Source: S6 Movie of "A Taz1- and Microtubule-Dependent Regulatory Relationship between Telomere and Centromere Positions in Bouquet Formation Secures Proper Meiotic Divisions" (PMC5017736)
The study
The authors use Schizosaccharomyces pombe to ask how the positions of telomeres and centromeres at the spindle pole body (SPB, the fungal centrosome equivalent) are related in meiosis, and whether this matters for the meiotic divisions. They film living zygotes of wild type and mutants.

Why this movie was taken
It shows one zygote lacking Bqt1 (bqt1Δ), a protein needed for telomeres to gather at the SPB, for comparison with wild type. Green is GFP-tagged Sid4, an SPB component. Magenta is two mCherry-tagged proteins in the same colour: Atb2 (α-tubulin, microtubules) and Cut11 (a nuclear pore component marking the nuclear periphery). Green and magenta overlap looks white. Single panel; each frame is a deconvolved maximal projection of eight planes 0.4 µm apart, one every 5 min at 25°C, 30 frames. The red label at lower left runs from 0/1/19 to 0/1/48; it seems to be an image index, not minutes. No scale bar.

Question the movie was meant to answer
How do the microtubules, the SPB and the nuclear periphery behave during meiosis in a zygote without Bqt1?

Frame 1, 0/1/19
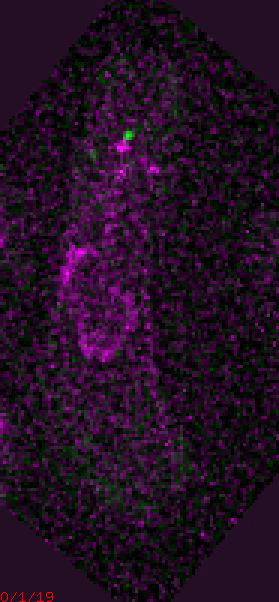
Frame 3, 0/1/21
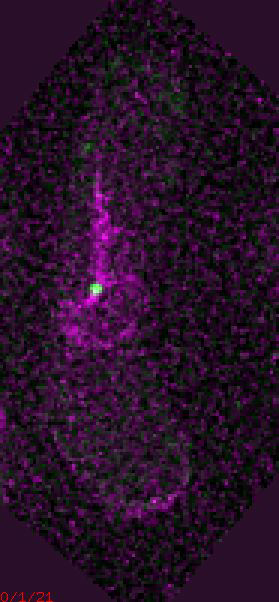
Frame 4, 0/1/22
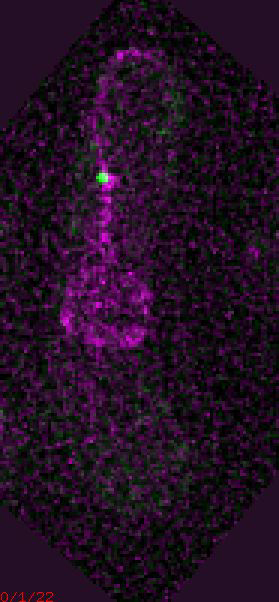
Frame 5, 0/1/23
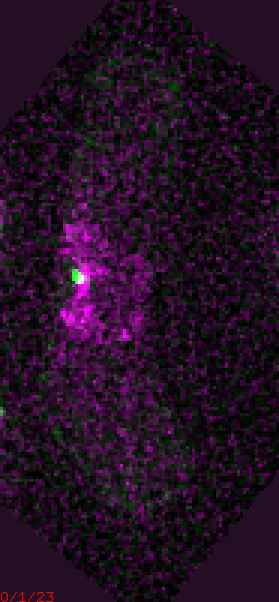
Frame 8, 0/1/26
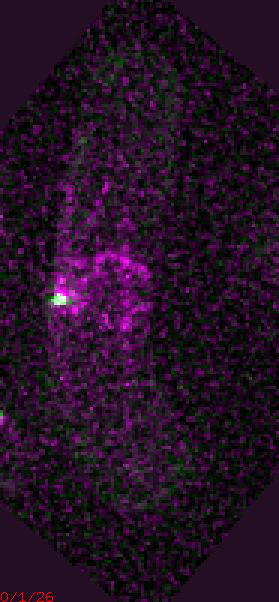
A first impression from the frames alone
An mCherry-rich site without Sid4 marks the place where the SPB later settles and starts the one-ended bundle. Frames: the same shoulder of the rim is bright in frame 1, lies at the base of a long bundle in frame 2, and becomes a compact bright patch without Sid4 in frames 6 and 7. In frame 6 a thick mCherry line along the flank joins this patch to the SPB. By frame 7 the SPB has closed roughly 40% of the gap while the patch stays put. The patch fades, but by frame 11 the SPB sits at almost the same place, and in frame 12 the bundle starts there. Established: in early meiotic prophase, microtubule-organising material can also form away from the SPB, at telomeres. Inference: this may be a stable envelope domain (LINC complexes, ungathered telomeres, clustered Cut11) or a nearby cortical anchor that captures microtubules and reels in the SPB, in effect choosing where the SPB meets the envelope. The notes follow the SPB but do not treat this site as an object.

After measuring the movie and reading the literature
Brief bright nuclear-edge spot near later spindle pole
In one mutant yeast zygote a bright red-channel spot without the spindle-pole marker sits at the nuclear edge in two frames, is lost for three, and the spindle pole later stops close to the same place; the match is real but is a single event, and nothing in the movies shows that the spot chose the position.

What is missing comes first. Only one bqt1Δ zygote covers this stage, tubulin and Cut11 share one colour, and only projections every 5 min are available. Whether such patches predict where the spindle pole body (SPB) settles needs many zygotes; what the patch is made of needs separate colours. Neither test can be run here.

The patch itself is real in two frames. In frames 6 and 7 it stands about 10 robust SD above background, with green near background, and a line along the flank joins it to the SPB. The SPB gets 43% closer between them. In frames 11-12 it lies 2-13 px from the patch positions, and by frame 12 the angle on the nucleus matches too.

One lasting site is not borne out. The place is empty in frames 3, 4 and 10, and has only rim-level signal in 8 and 9. The SPB was 21-27 px from it in frame 5, swung away, came partway back, stalled for two intervals, and arrived in frame 11. By frame 15 it had moved on about 30 px.

How telling is the match? Six of 28 Sid4-free foci in frames 1-10 lie within 15 px of the later SPB; at the highest threshold it is 2 of 2, but these are one patch. The chance of such an angular match is about 9% on a uniform rim and about 25% if the SPB keeps to this flank, so the match is suggestive only.

Wild type has a Sid4-free focus at the nuclear tip one frame before its spindle, visible uncommented in Fig 9A. Its SPBs were 106 and 116 px away and never came nearer than 44 px. That is 0 of 1 for settling, though this focus is smaller and may differ in kind. S7 starts too late.

The best-supported reading is microtubule material gathered where a bundle meets the nuclear edge. In frame 7 a line clearly continues up the cell from the patch. In frame 6 it does not (78 against 64-68 in controls), which goes against a plain crossing and leaves room for a bundle end or a small organising centre. SPB-free sites at nuclear pores are known in interphase. A telomere-based centre is unlikely, since Bqt1 is essential for that link.

The source does not describe the patch, and its mutant strip begins at frame 11. What is left is one unexplained coincidence in one cell; that the site chose the SPB position is untested and, on this evidence, unlikely.

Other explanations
(1) A true non-SPB microtubule-organising centre on the envelope, not placing the SPB: ~20%. For: compact, Sid4-free, ends a line in frame 6 and has lines on both sides in frame 7; nuclear-pore centres are known in interphase. Against: no nucleation seen; no gamma-tubulin or Mto1 marker (untested).
(2) Envelope domain or cortical anchor that captures microtubules and reels in the SPB (first reader): ~10%. For: 43% closing in one interval; final match 2-13 px; 1 of 1 bright patch later meets the SPB. Against: no patch in frames 8-10, stalled and non-monotonic approach, SPB moves on about 30 px by frame 15, 0 of 1 in wild type.
(3) Telocentrosome at ungathered telomeres: ~3%. Against: Bqt1 is essential for the telomere-LINC link and is missing here; telomeres not imaged.
(4) Rim fold, local Cut11 cluster or Sid4-free SPB fragment: ~7%. For: brightness continues along the upper rim in frame 6. Against: in frame 7 it lies slightly outside the rim, on the line. Cannot be separated in one colour.

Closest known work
Nearest: PMC6008054 (opened, passages): Mto1 docks at nuclear pores and makes SPB-free microtubule sites on the nuclear envelope in interphase. Same: a possible SPB-free envelope site. Different: vegetative interphase, markers present, no link to SPB settling. Left as new: only one transient, unidentified focus in late bqt1Δ meiotic prophase and its match with the later SPB position.
PMC5017736 (opened): same movie; several microtubules along the cell axis after the horsetail stage; does not mention the patch.
PMC5674143 (opened, passages): without Bqt1, prophase SPB oscillation is prolonged; monopolar spindles, or microtubules from the nucleus but not the SPB. Different: spindle stage, not a pre-spindle patch.
PMC3382715 (opened, passages): microtubule-organising structure beside the meiotic SPB; different because it is at the SPB.
PMC8060462 (opened, review passages): SPBs often pulled apart from the nucleus when the bouquet is defective; fits frames 1, 2 and 4.
PMC2989437 (abstract listing only): types of Mto1-dependent microtubule-organising centres.

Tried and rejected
Drift or duplicated frames (rejected: <=6 px, 30 distinct frames). Weak Sid4 at the patch (green near background). A continuous site from frame 1 (absent in 3, 4, 10). Simple microtubule crossing in both frames (supported in frame 7, not in frame 6). My earlier statement that the wild-type spindle starts well away from the tip focus was too simple: the upper wild-type SPB is 57 px from the focus's earlier place in frame 9 and 44-54 px in frames 10-14, so it approaches but does not meet it. Wild-type magenta peaks in frames 9-12 may include spindle and are not used. A telocentrosome is disfavoured by genotype, not by a marker.

